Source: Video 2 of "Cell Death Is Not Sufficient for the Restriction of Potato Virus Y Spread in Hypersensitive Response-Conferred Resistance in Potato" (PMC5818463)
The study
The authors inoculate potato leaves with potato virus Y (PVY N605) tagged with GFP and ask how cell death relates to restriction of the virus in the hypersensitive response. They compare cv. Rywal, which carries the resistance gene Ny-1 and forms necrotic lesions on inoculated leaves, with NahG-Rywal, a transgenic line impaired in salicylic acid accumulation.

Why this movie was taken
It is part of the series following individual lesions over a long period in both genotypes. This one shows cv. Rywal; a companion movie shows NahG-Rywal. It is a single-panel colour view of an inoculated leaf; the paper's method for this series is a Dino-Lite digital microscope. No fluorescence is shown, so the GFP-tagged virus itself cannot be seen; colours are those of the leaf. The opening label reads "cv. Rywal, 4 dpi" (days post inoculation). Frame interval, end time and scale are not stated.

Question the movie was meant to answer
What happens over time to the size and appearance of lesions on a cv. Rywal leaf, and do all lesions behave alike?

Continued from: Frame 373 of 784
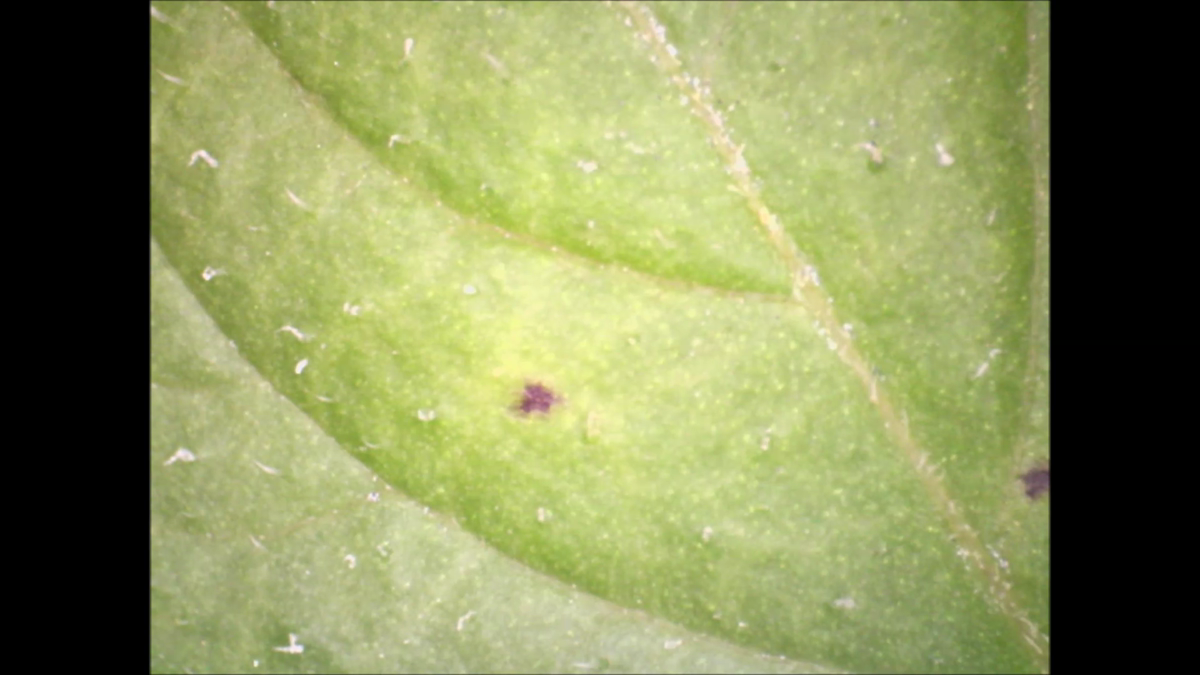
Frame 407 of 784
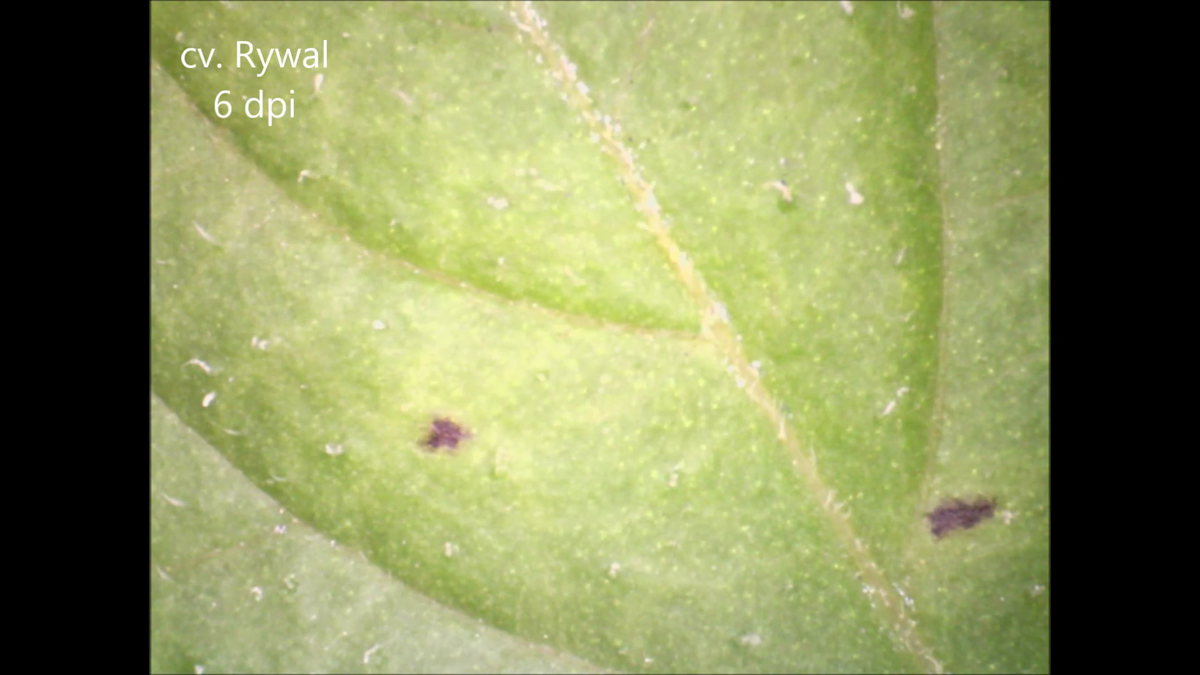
Cell death advances slowly here, about 4.5 hours if frames are 8 minutes apart. In the lesion across the main vein, the old lobed core keeps its outline, but the brown fringe and its spur on the flank farther from the vein darken and extend, adding about a tenth to the lesion's dark area. Border cells already damaged are probably collapsing and oxidising their phenolics, with a few new neighbours beginning to brown.

The longer lesion returns whole because the leaf jumps relative to the camera early on; afterwards it gains only about a twentieth and ends just short of the nearby hair. It is larger, denser and has less fringe, so the two sites still differ, perhaps in virus spread or defence timing. The far-side lesions remain out of view.

The yellower mesophyll near the fringed lesion largely travelled with the leaf when it jumped, as chlorophyll loss in that tissue would, so early chlorosis now deserves weight beside illumination and blade curvature.

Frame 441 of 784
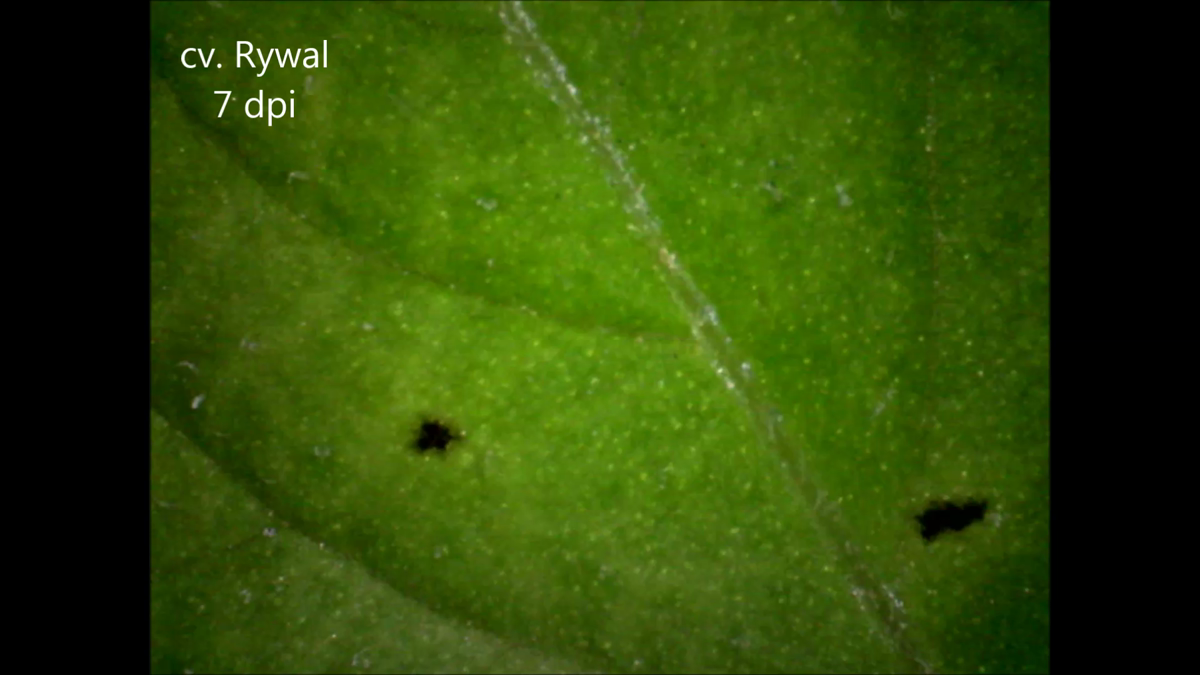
Recruitment of cells into death nearly pauses at both sites through the last hours of this light period, as it had slowed late in the previous day. Up to dark, the lesion across the main vein keeps its lobed core, brown fringe and spurs, and the longer lesion still ends just short of the same hair; each gains only a few per cent in dark area. Border cells therefore seem to linger in a damaged state, perhaps because virus reaching them is limited or because the death response is weaker at this time of day, but no arrest of the virus can be read from this.

The third night then begins, about 172 frames after the second, supporting the daily cycle and roughly 8 minutes per frame. Both lesions turn black at once without enlarging, and their small shift is shared by veins and hairs.

The yellower mesophyll beside the fringed lesion loses most of its contrast in dim light, which cannot show hue well, so it neither supports nor excludes chlorosis. No new lesion appears between the veins.

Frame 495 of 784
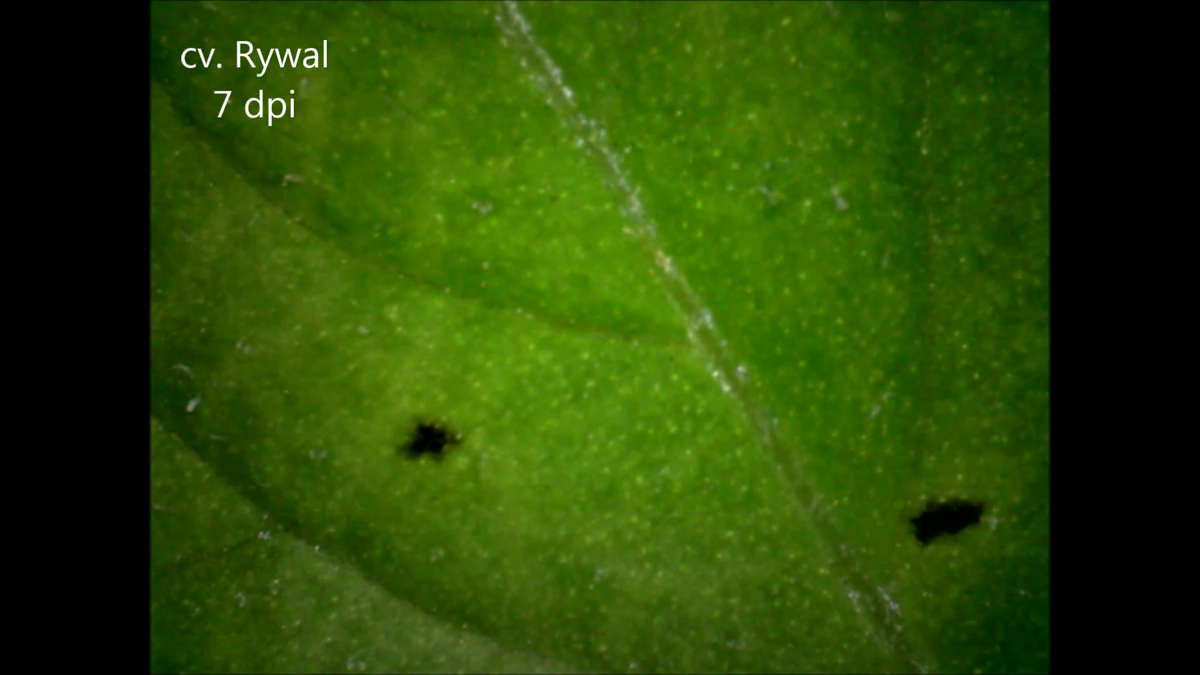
Cell death edges outward again during this night, mostly in its last third. In the lesion across the main vein the dark area grows by about a quarter, chiefly on the flank away from the vein, even after allowing for the leaf drift shared by veins and hairs. This is the flank where fringe and spur cells were darkening earlier, so already damaged border cells and some neighbours are probably now browning. The dim light stays steady, so the extension is not simply a lighting change, though dim light makes partly browned cells look fully dead.

The longer lesion gains about a tenth in area but almost no length. Its notched edges become fuller, perhaps as surviving cells between dead lobes die.

The near-pause before dark was therefore not permanent arrest. Growth that quickens late in the night has now followed a quiet evening more than once, which suggests a daily rhythm in the death response or in virus spread. No new lesion appears in the intervening mesophyll. If frames are 8 minutes apart, these gains took about 7 hours; whether virus lies beyond the margins remains unseen.

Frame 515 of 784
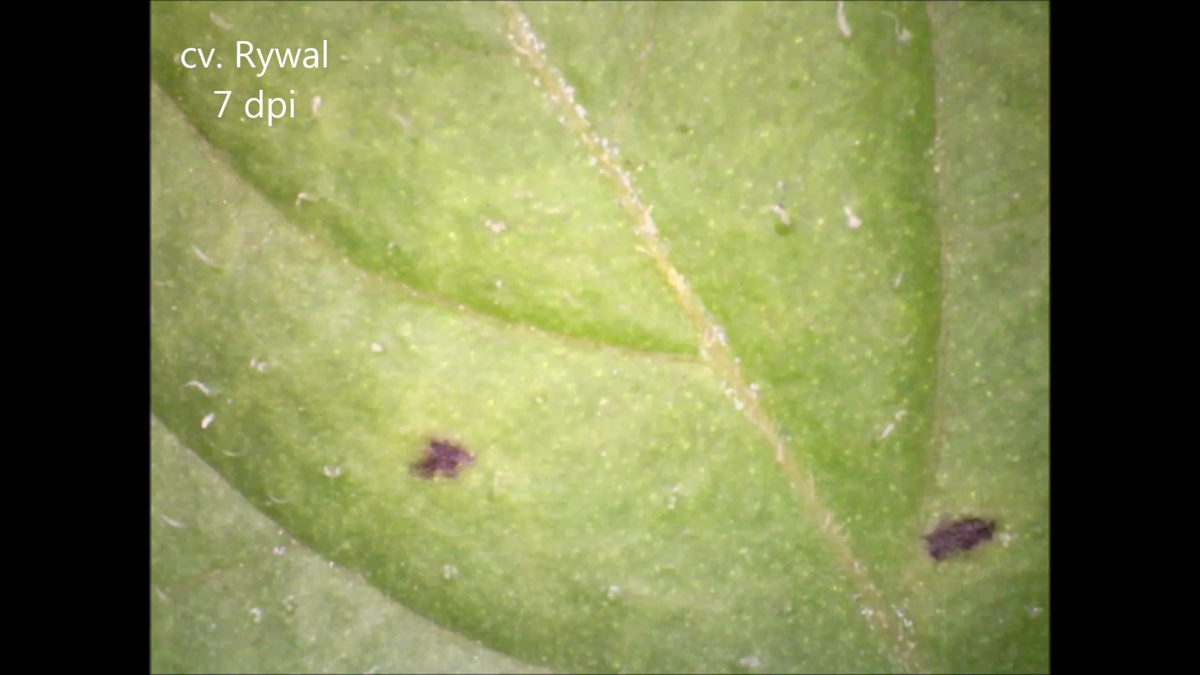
Returning daylight both reveals the night's growth and accompanies more of it. In the lesion across the main vein, a dark, lobed core is flanked away from the vein by paler brown streaks. Over these first two lit hours or so the streaks darken and merge toward a lobe, adding about a fifth to the lesion's dark area. Much of what looked like solid extension in dim light was therefore probably border tissue still browning and not fully collapsed, and it is now progressing quickly.

The longer lesion is more uniformly dark and still ends just short of the same hair; it gains under a tenth, by filling along its flanks. The two sites stay distinct, one nearly all collapsed tissue, the other with a broader damaged border. A faint pale rim around both could be early chlorophyll loss, but bright light and blade curvature make that uncertain.

As on an earlier morning, the quickest browning follows lights-on. The whole leaf also shifts and dims slightly at the end, which contributes little to the steady gain before it. The night lasted roughly 58 frames, consistent with the 8 h estimate. No new lesion appears.

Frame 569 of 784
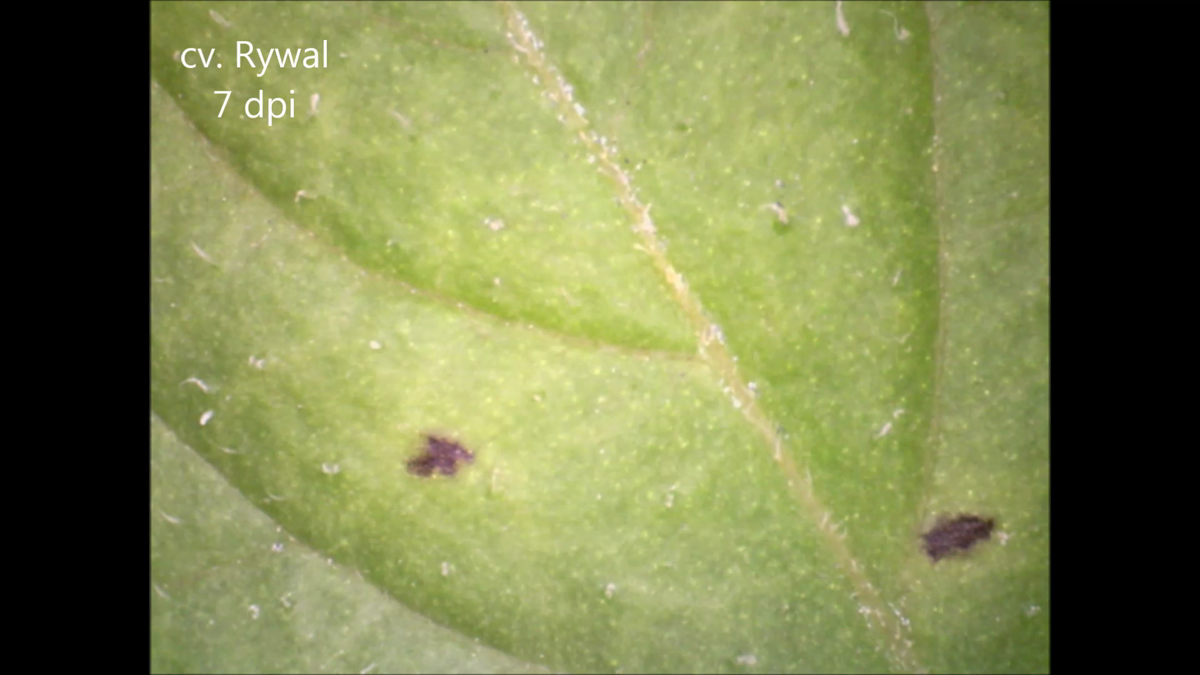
In the lesion across the main vein, border cells damaged earlier now seem to be completing their collapse, while neighbours join them more slowly than at first light. The brown streaks on the flank away from the vein darken gradually into a purple-brown lobe nearly as dark as the core, and the lesion gains about a sixth in dark area. That flank's outer limit moves only slightly relative to the nearby hair, so browning within the border outweighs outward spread. Lighting holds nearly steady, so continued phenolic oxidation in dying cells is the likeliest cause, though browning spreading from the older core would look similar. This supports a two-step border, in which cells first brown partially and then darken hours later, about 7 hours here if frames are 8 minutes apart.

The longer lesion does not lengthen toward its hair, but it broadens along both flanks and gains about a tenth. The two sites therefore both advance, in different ways. The narrow paler rims persist without clearly widening, and no new lesion appears between the veins. Arrest of the virus cannot be inferred from these margins.

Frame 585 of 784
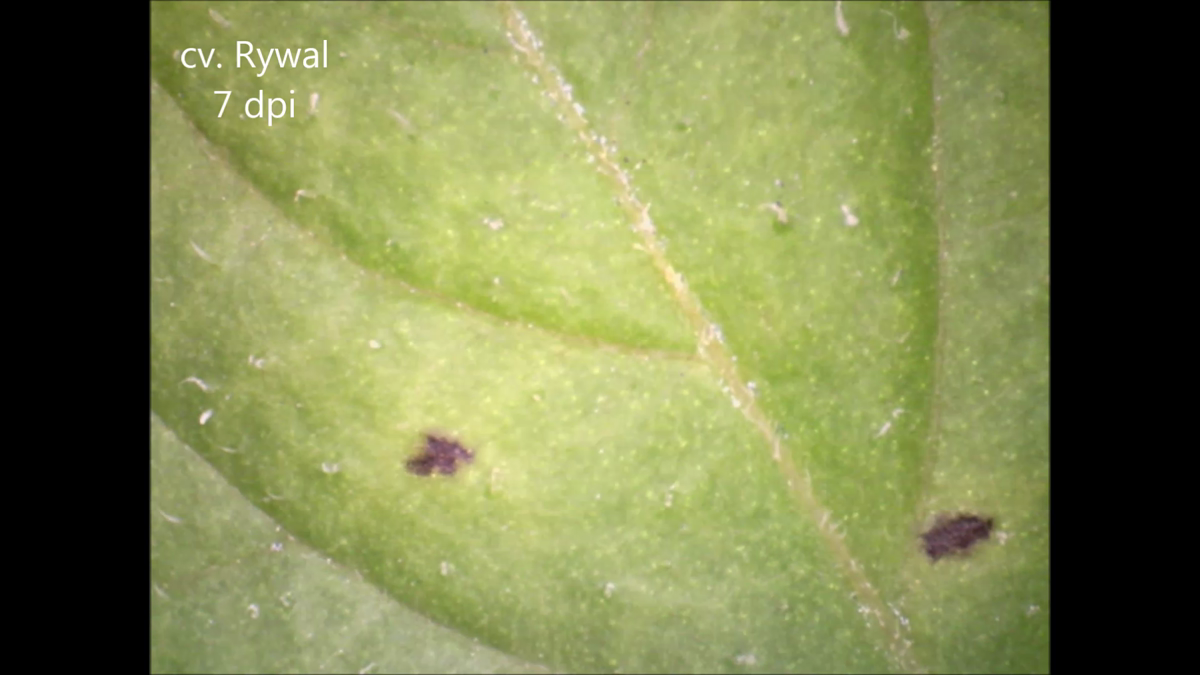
Neither lesion recruits a detectable number of new cells over this interval, about two hours if frames are 8 minutes apart. The lesion across the main vein keeps its lobes, its notch and its distance from the nearby hair, and the longer lesion still stops just short of its own hair. The recently darkened lobe stays nearly as dark as the core, which fits cells that have largely finished collapsing and browning, although two hours is too short to tell completion from the slow pace already seen.

The mesophyll above the fringed lesion looks slightly duller, but so does tissue far from either site, so a small drift in lighting or camera colour balance explains it better than chlorophyll loss. The paler rims do not widen, and no new lesion appears between the veins. Such quiet stretches have occurred before and ended in renewed browning, so this one does not show that death, still less the virus, has been arrested.

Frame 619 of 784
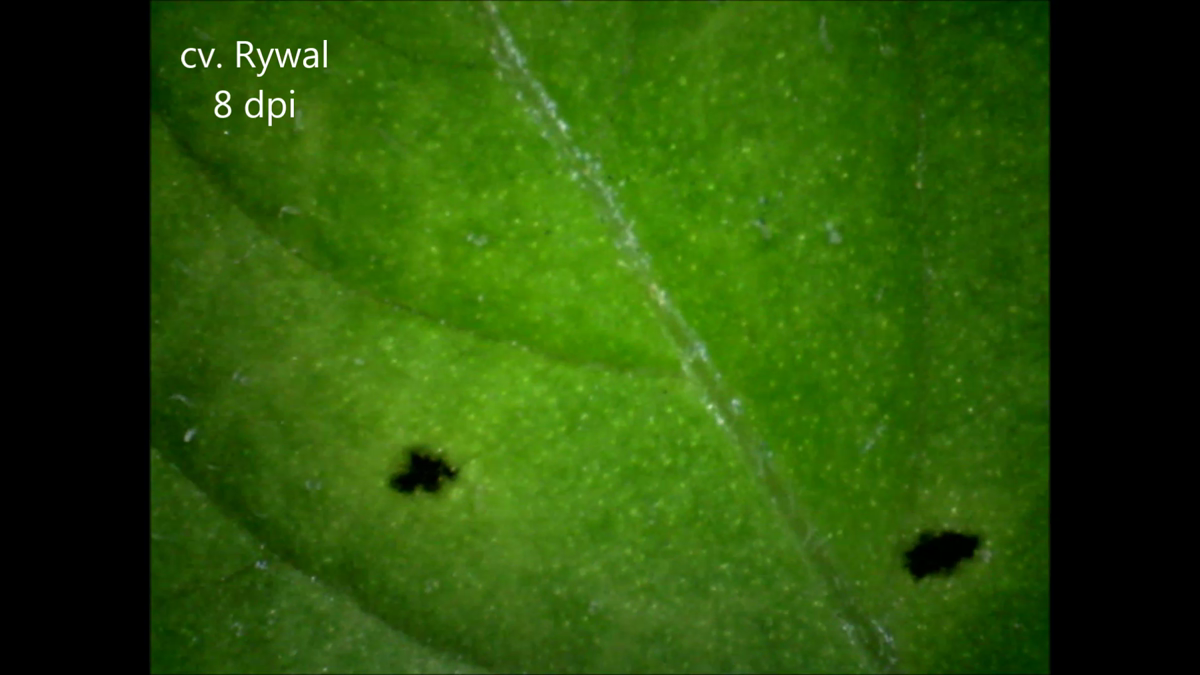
Neither lesion clearly recruits new cells into death here. Through the last hours of light, the lesion across the main vein keeps its lobes and notch and the longer lesion still ends just short of its hair; each gains two per cent or less, extending the earlier quiet stretch to the end of the day. That day's growth was thus concentrated in the morning, when border streaks darkened and the fringed lesion lengthened, and evenings have again been the quiet phase. Whether defence has slowed the virus, or it is moving without killing cells, remains unseen.

The fourth night then begins, about 172 frames after the third, as the label reaches 8 dpi. Dim light makes both lesions black and hides their mottling, so this is not a burst of phenolic oxidation, and their later displacement is shared with veins and hairs. A faintly yellower zone around the longer lesion seems to persist in the dark, which modestly favours local chlorophyll loss over glare. No new lesion appears between the veins.

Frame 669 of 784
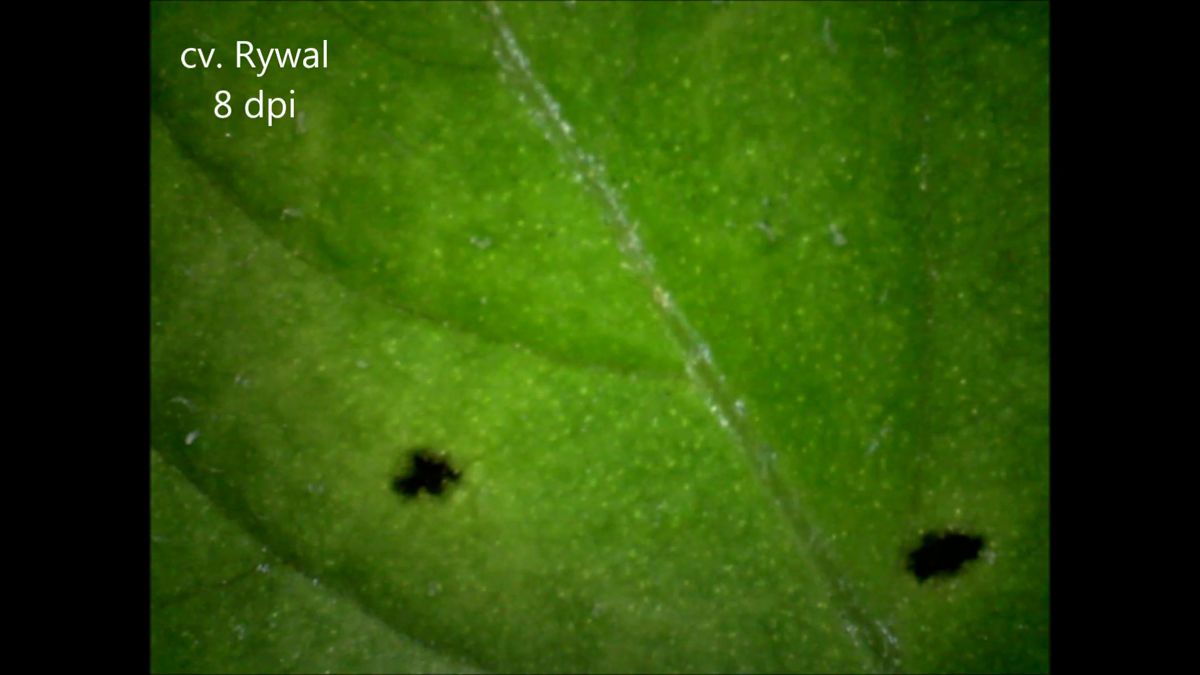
Cells keep joining both lesions during this night, fastest toward its end. If frames are 8 minutes apart, the interval is about 7 hours. The lesion across the main vein gains roughly a seventh in dark area since dusk: its lobe on the flank away from the vein pushes outward, its upper edge becomes blurred and fuller, and the notch remains. The longer lesion gains just under a tenth, mainly by broadening, and still stops short of its hair. The slight displacement of the whole leaf is shared with the veins and does not explain these changes. Dim light again exaggerates partly browned tissue, but it stays steady through the night.

The late-night quickening repeats the previous nights, so the quiet end of each day is a pause rather than exhaustion of the border.

The mesophyll turns yellower early in the interval, but tissue far from either lesion does too, so colour balance explains much of it. A local yellowish zone around the longer lesion persists and remains compatible with modest chlorophyll loss. No new lesion appears between the veins, and whether virus has moved farther cannot be seen.

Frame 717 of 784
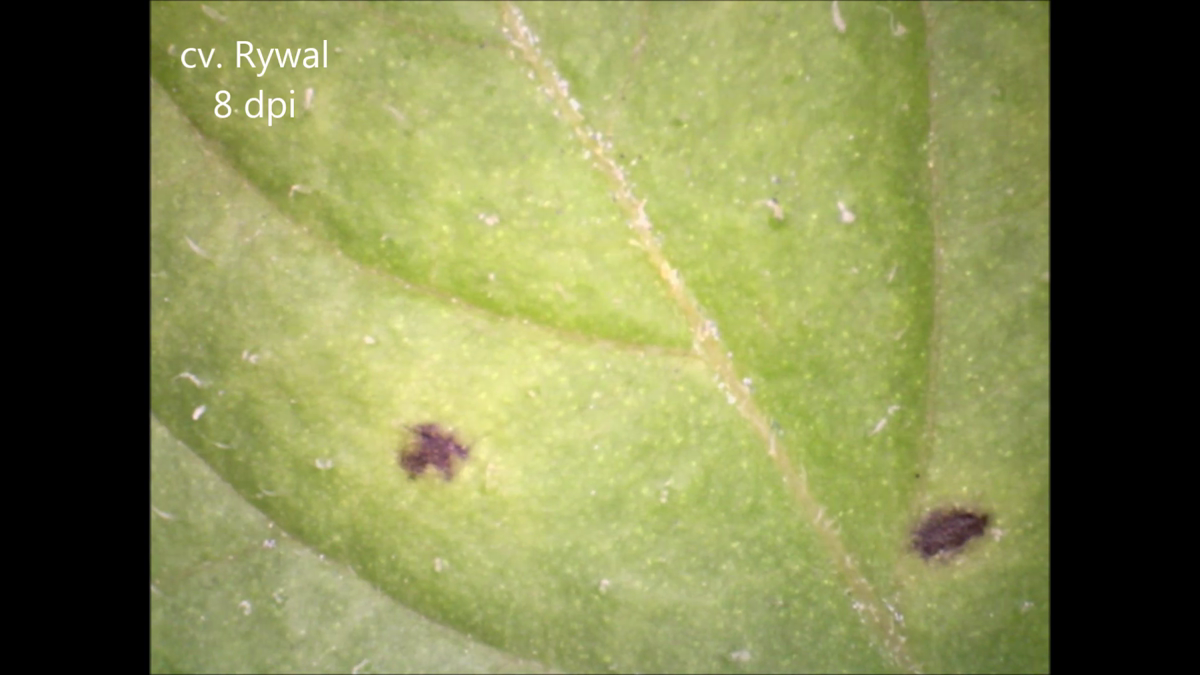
Daylight returns to show that the night added dead tissue, and death then spreads clearly through the morning, about 5 h of light at 8 minutes per frame. In the lesion across the main vein a pale upper fringe browns into a broad cap crossed by a dark streak, and two short projections grow out on either side of the notch. Its dark area rises by about a sixth in these hours, after a gain of about a seventh overnight. As the fringe was pale before it darkened, border cells again seem to brown in steps. The longer lesion keeps its end near the hair but broadens and gains about a tenth, and its edge acquires a soft brown fringe.

A narrow yellowish rim surrounds the longer lesion in both dim and bright light, and the mesophyll beside the other lesion has become yellower than tissue farther away without becoming brighter. Both favour local chlorophyll loss in stressed but uncollapsed mesophyll.

A tiny dark speck appears by the side vein near the longer lesion, at full size within about a quarter of an hour. Lesions here darken over hours, so it is more likely debris than a new death site. Whether virus is confined remains unseen.

